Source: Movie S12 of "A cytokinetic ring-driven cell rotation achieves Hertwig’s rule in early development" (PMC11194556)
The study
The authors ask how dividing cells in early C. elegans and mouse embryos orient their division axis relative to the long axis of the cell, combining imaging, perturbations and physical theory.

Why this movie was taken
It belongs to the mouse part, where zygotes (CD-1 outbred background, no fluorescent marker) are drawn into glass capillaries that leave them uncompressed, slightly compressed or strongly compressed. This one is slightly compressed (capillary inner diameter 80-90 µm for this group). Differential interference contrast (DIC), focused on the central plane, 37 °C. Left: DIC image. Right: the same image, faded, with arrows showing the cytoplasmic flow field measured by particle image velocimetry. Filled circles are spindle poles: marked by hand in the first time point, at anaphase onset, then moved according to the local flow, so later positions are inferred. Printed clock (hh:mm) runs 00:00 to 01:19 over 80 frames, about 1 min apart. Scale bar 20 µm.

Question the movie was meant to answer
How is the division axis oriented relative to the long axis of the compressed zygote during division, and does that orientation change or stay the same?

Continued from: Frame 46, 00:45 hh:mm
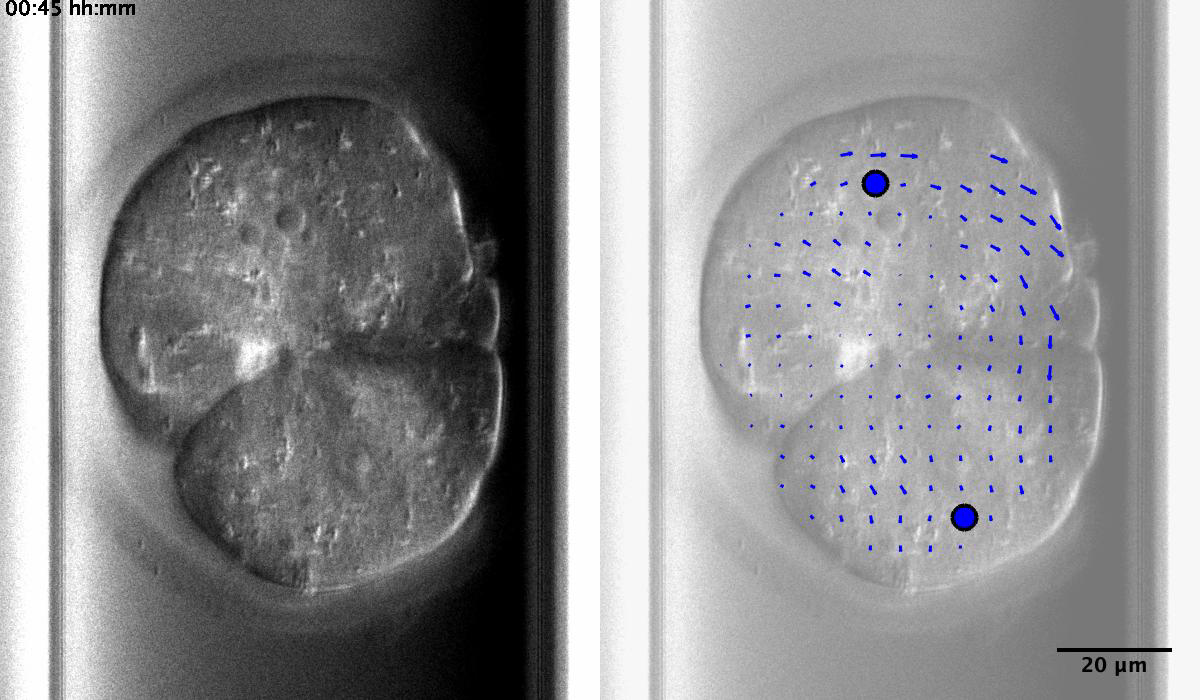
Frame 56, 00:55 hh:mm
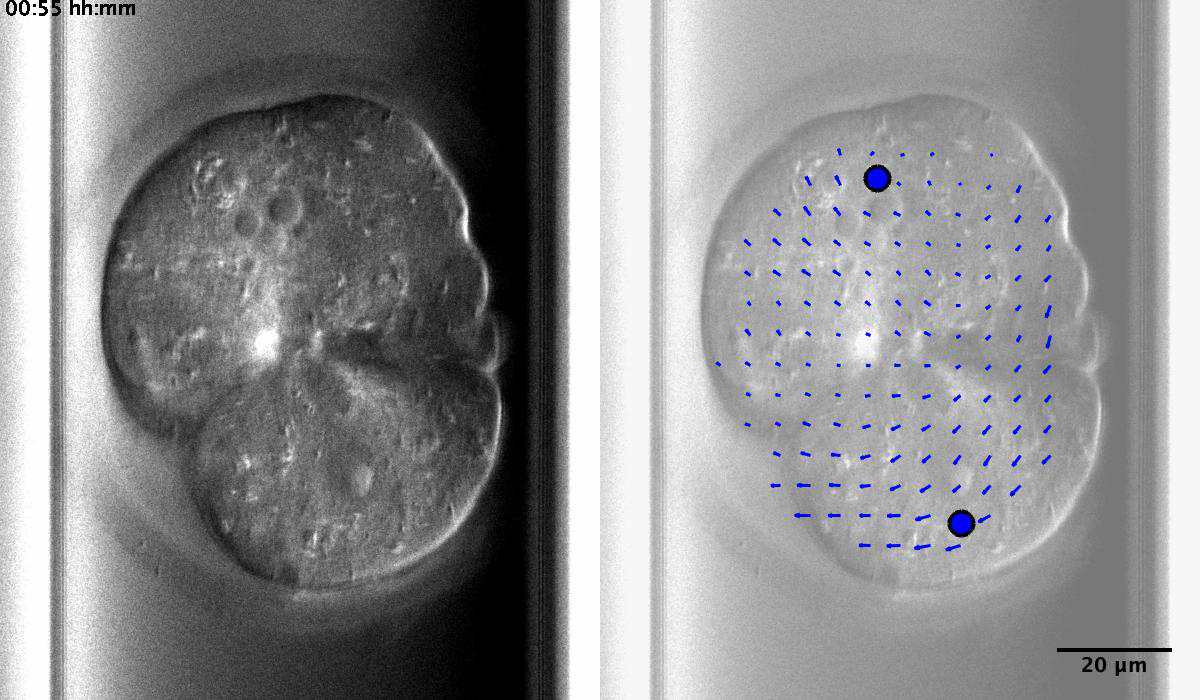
The embryo is settling as two rounding daughters, and both are probably rebuilding nuclei. The two larger bodies in the upper daughter keep growing, to roughly 6 and 5 µm, with the small third one still beside them, while a smooth oval body becomes clear in the lower daughter. All lie just inside the inferred poles, where telophase chromosomes should be. Their shading has the same sense as the cell's own edges, so they are probably denser than the cytoplasm, which argues against watery vacuoles. The lower body sits in a granule-poor halo about 11 µm across. It could therefore be a nucleolus precursor body inside a larger young nucleus, rather than a whole nucleus; two-cell mouse nuclei are known to contain such compact spheres (PMC11065130).

The cell surface is still turning slightly. The polar body and adjacent cleft slide about 4-5 µm in the earlier sense, while the opposite cleft shifts the other way, turning the line between them by several degrees. The lower daughter's rounding also moves that cleft, so some of this is shape change. The inferred tilt falls only from about 15° to 14°, and flow reverses between minutes.

Slack surface beside the polar body gathers into one rounded lobe of the upper daughter. A small dot sharpens on the boundary, midway between the inferred poles, perhaps a midbody, although DIC cannot identify it.

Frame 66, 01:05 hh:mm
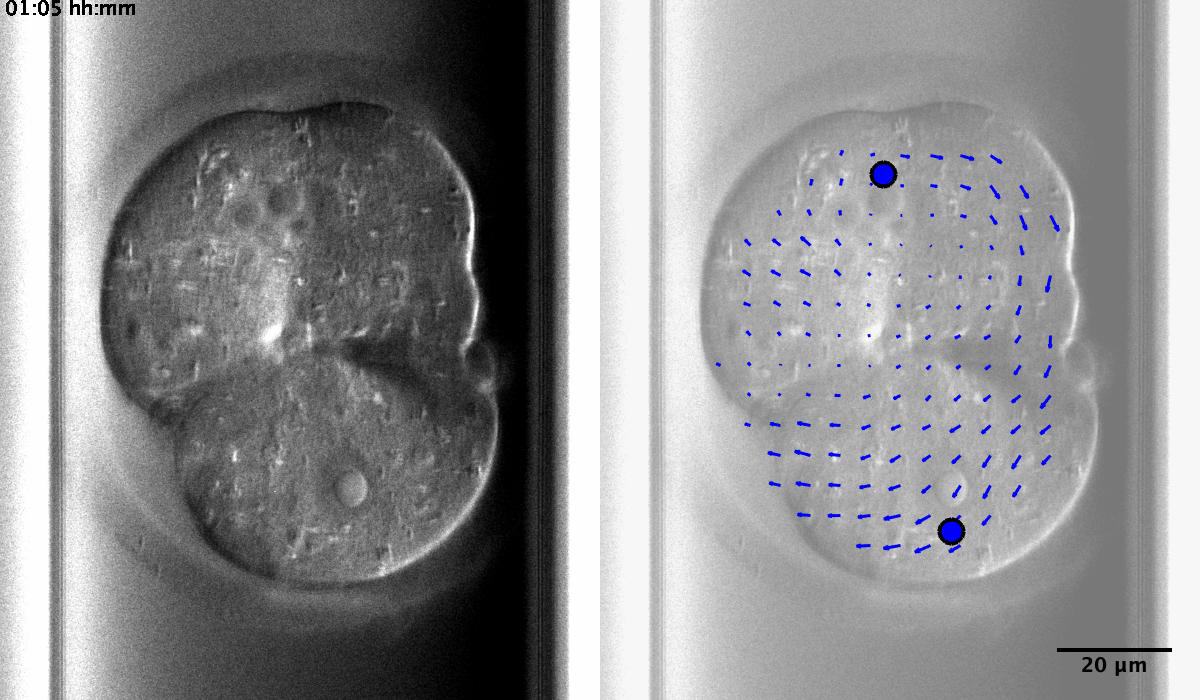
The two daughters are entering interphase, probably with nuclei rebuilding, while the pair resumes a slow turn toward the capillary axis. The oval body in the lower daughter becomes a sharp disc about 5 to 6 µm wide, still ringed by a darker, granule-poor halo. The upper daughter keeps its cluster of three bodies, and none has fused. They could be separate nuclear vesicles, or several nucleolus precursor bodies inside a nucleus whose envelope DIC does not resolve; dense shading makes vacuoles less likely.

These bodies offer a check on the inferred poles. The line between the largest upper body and the lower one turns roughly 3°, matching the inferred tilt's fall from about 14° to 11°. The polar body slides about 4 µm in that sense, and the opposite cleft also shifts that way. Rotation therefore outlasts furrow closure; probably the daughters are still settling against the zona.

The upper daughter's flank smooths as its bulges shrink, while a shallow dent deepens at its far end, perhaps from local cortical contraction. Embryo length falls slightly, to about 84 µm. The possible midbody stays on the boundary.

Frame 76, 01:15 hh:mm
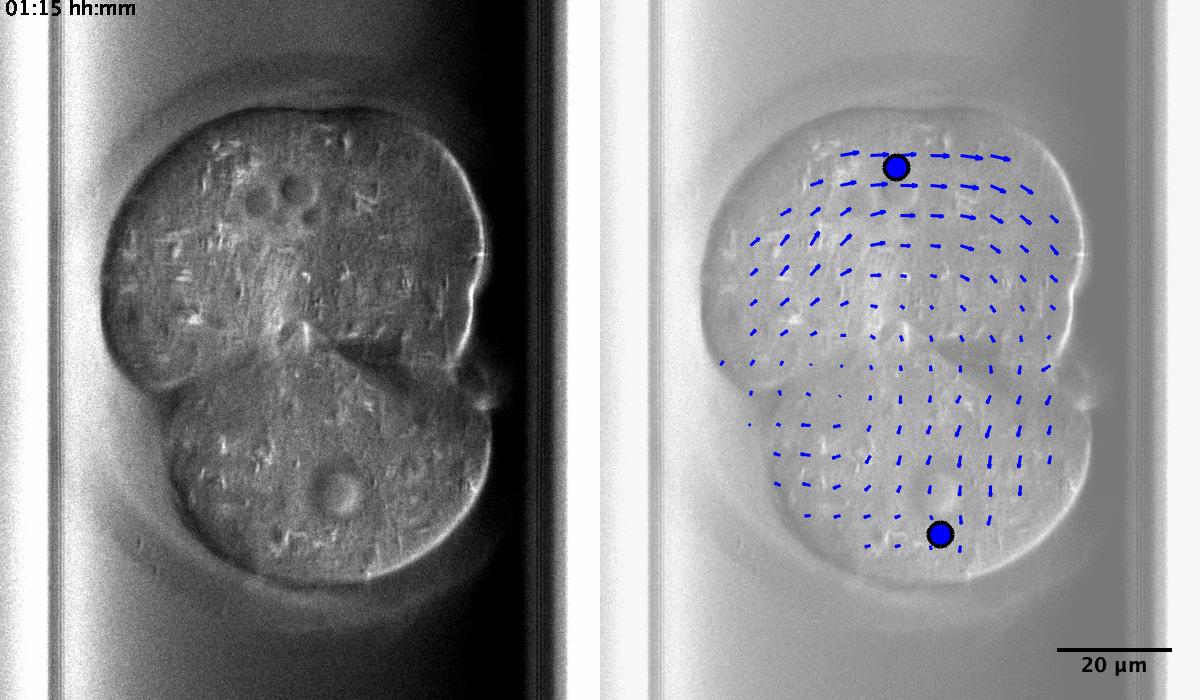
The two daughters keep turning together toward the capillary axis well after cleavage, while the probable nuclear bodies in them persist or enlarge. The inferred tilt falls from about 11° to 7°, and the line joining the largest upper body to the lower one turns about 5° the same way. The polar body slides about 4 µm in that sense and the opposite cleft shifts the other way, so surface and interior turn as one. Cytoplasm first streams away from the polar-body flank in the lower daughter, then toward it in the upper. These alternating sweeps probably combine rotation with drift.

The lower body widens to roughly 7 µm and its shaded rim strengthens from 72 minutes, consistent with a swelling nucleus or nucleolus precursor body, though a focus change could explain much of it. The three upper bodies remain separate. The upper daughter's dent fades and its shoulder rounds, as expected when cortical tension relaxes and evens out.

At mid-boundary, a small lens-shaped body sharpens. It may be the midbody region; in other mouse embryos, cytoplasmic bridges persist into interphase. A trapped vesicle would look similar.

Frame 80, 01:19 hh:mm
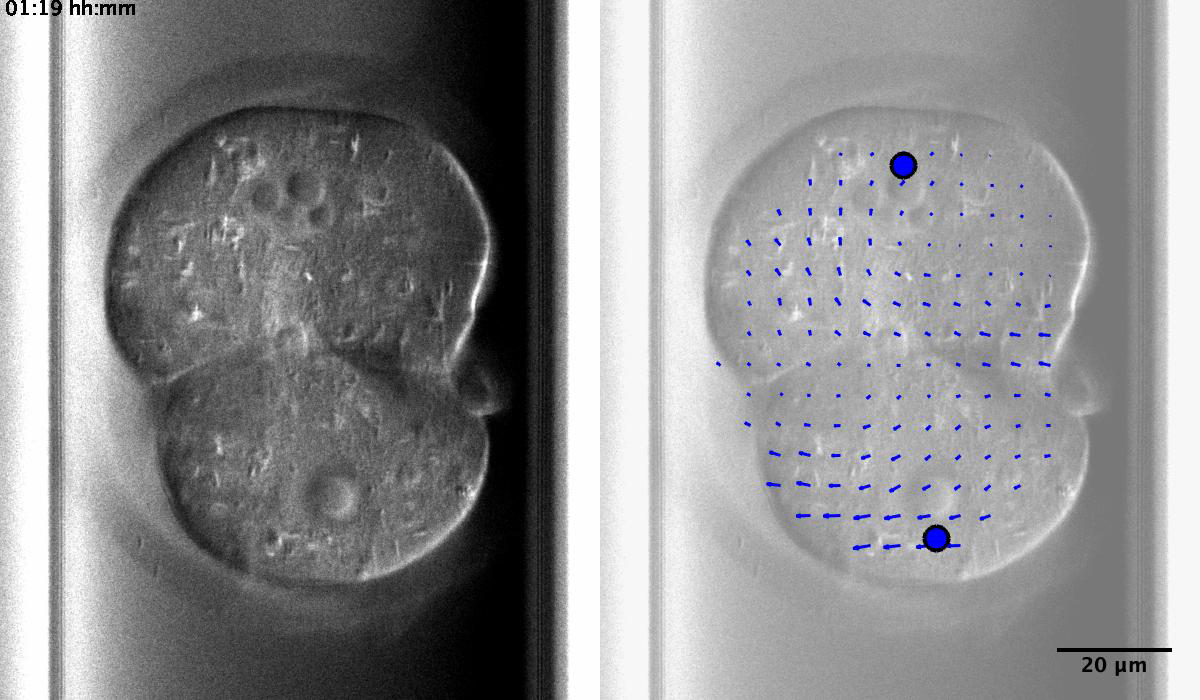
The two daughters continue turning as one body, leaving the division axis almost aligned with the capillary. The inferred tilt falls from about 7° to 5°, and the line joining the largest upper body to the lower one turns about 3° the same way. The upper daughter shifts slightly toward the polar-body side and the lower one away from it. Cytoplasm circulates around the pair most clearly at 76 minutes, then sweeps alternately through each daughter as drift adds to rotation.

The probable nuclear bodies stay separate and change little in size. The lens-shaped body on the boundary looks rounder by the last minute, so a trapped vesicle remains as plausible as a midbody.

Across the movie, the axis turned roughly 30°, starting after anaphase began and continuing past furrow closure. The axis therefore did not stay fixed. Probably elongation and cleavage gave the embryo a two-lobed shape that relaxed into the free length of the squeezed zona. Mouse embryos that are not squeezed can also turn inside a still zona during and after cleavage (PMC8713988), so turning alone does not show guidance by compression, and this one embryo cannot separate it from active cortical forces.

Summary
A mouse zygote divides with an acentriolar spindle and a contractile cortex inside a zona that the capillary walls confine. At anaphase onset (00:00) the zygote was almost round, with its spindle about 35° off the capillary. It first lengthened along that oblique spindle (00:04–00:08), and its flanks then flattened. From about 00:10 the division axis began turning toward the capillary while cytoplasm circulated. The furrow indented from both flanks by 00:16–00:19, narrowed faster after 00:27 and nearly closed by 00:33–00:35. The axis turned at roughly 1° per minute through this period, reaching about 17° at 00:31. Small round bodies, probably nuclear, appeared near the upper pole from about 00:31 and in the lower daughter from about 00:42. The turn almost paused from 00:35 to 00:55 while the daughters settled. A slower turn, near 0.4° per minute, then brought the axis to about 5° by 01:19. Probably constriction made a two-lobed embryo that slipped toward the free space at the zona's ends. Forces were not measured, so active cortical contributions remain possible.

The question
The division axis began oblique to the capillary and turned about 30°, ending nearly aligned, so it changed during division. The movie answers this clearly for one embryo: compare 00:00 (35°), 00:15 (30°), 00:31 (17°), 00:55 (14°) and 01:19 (5°). Pole positions after 00:00 are inferred from flow, but the turning furrow (00:23–00:31) and the line between the round bodies (about 16° at 00:55, 5° at 01:19) support the turn. Alignment with the cell's own long axis is answered only partly: the zygote was barely elongated at the start and first lengthened along the spindle. The companion movies fit a role for confinement. The uncompressed embryo's axis stayed crosswise (about 81° to 84°), the strongly compressed one began within about 4° of the capillary and stayed within about 10°, and another slightly compressed one turned from 69° to 53° in its first half hour. These are single embryos, and mouse embryos that are not squeezed can also turn inside the zona (PMC8713988), so the cause stays open.

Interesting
1. The polar body moved roughly 80° around the embryo, from beside the upper pole into the cleft, while the axis turned only 30°. Cortical flow toward the furrow probably carried it, as the surface and polar body move into the groove together in other mouse zygotes (PMC8713988); it therefore overstates rotation as a landmark. I am fairly sure of the excess movement, less of its cause. Surface beads and labelled myosin could separate flow from rotation.

2. The upper daughter holds at least three round bodies, the lower one clear body in this plane. Similar clusters form in the companion embryos, including the uncompressed one, so chromosome missegregation is not the favoured reading. Their dense shading and the granule-poor halo around the lower body suggest nucleolus precursor bodies inside young nuclei, or separate nuclear vesicles. I am fairly sure they are nuclear, unsure which. Histone, lamin and nucleolar labels with z-stacks would test this.

3. The turn slowed after furrow closure, then resumed after 00:55. Daughters relaxing or changing adhesion in interphase could drive a second phase. Slow rotation for hours after cleavage is known in other mouse embryos (PMC8713988), so one long settling process with a pause is also possible. I am confident of the pause, which texture tracking also shows, but not of a distinct mechanism. Tracking labelled nuclei, removing the zona or inhibiting myosin after cleavage would help.

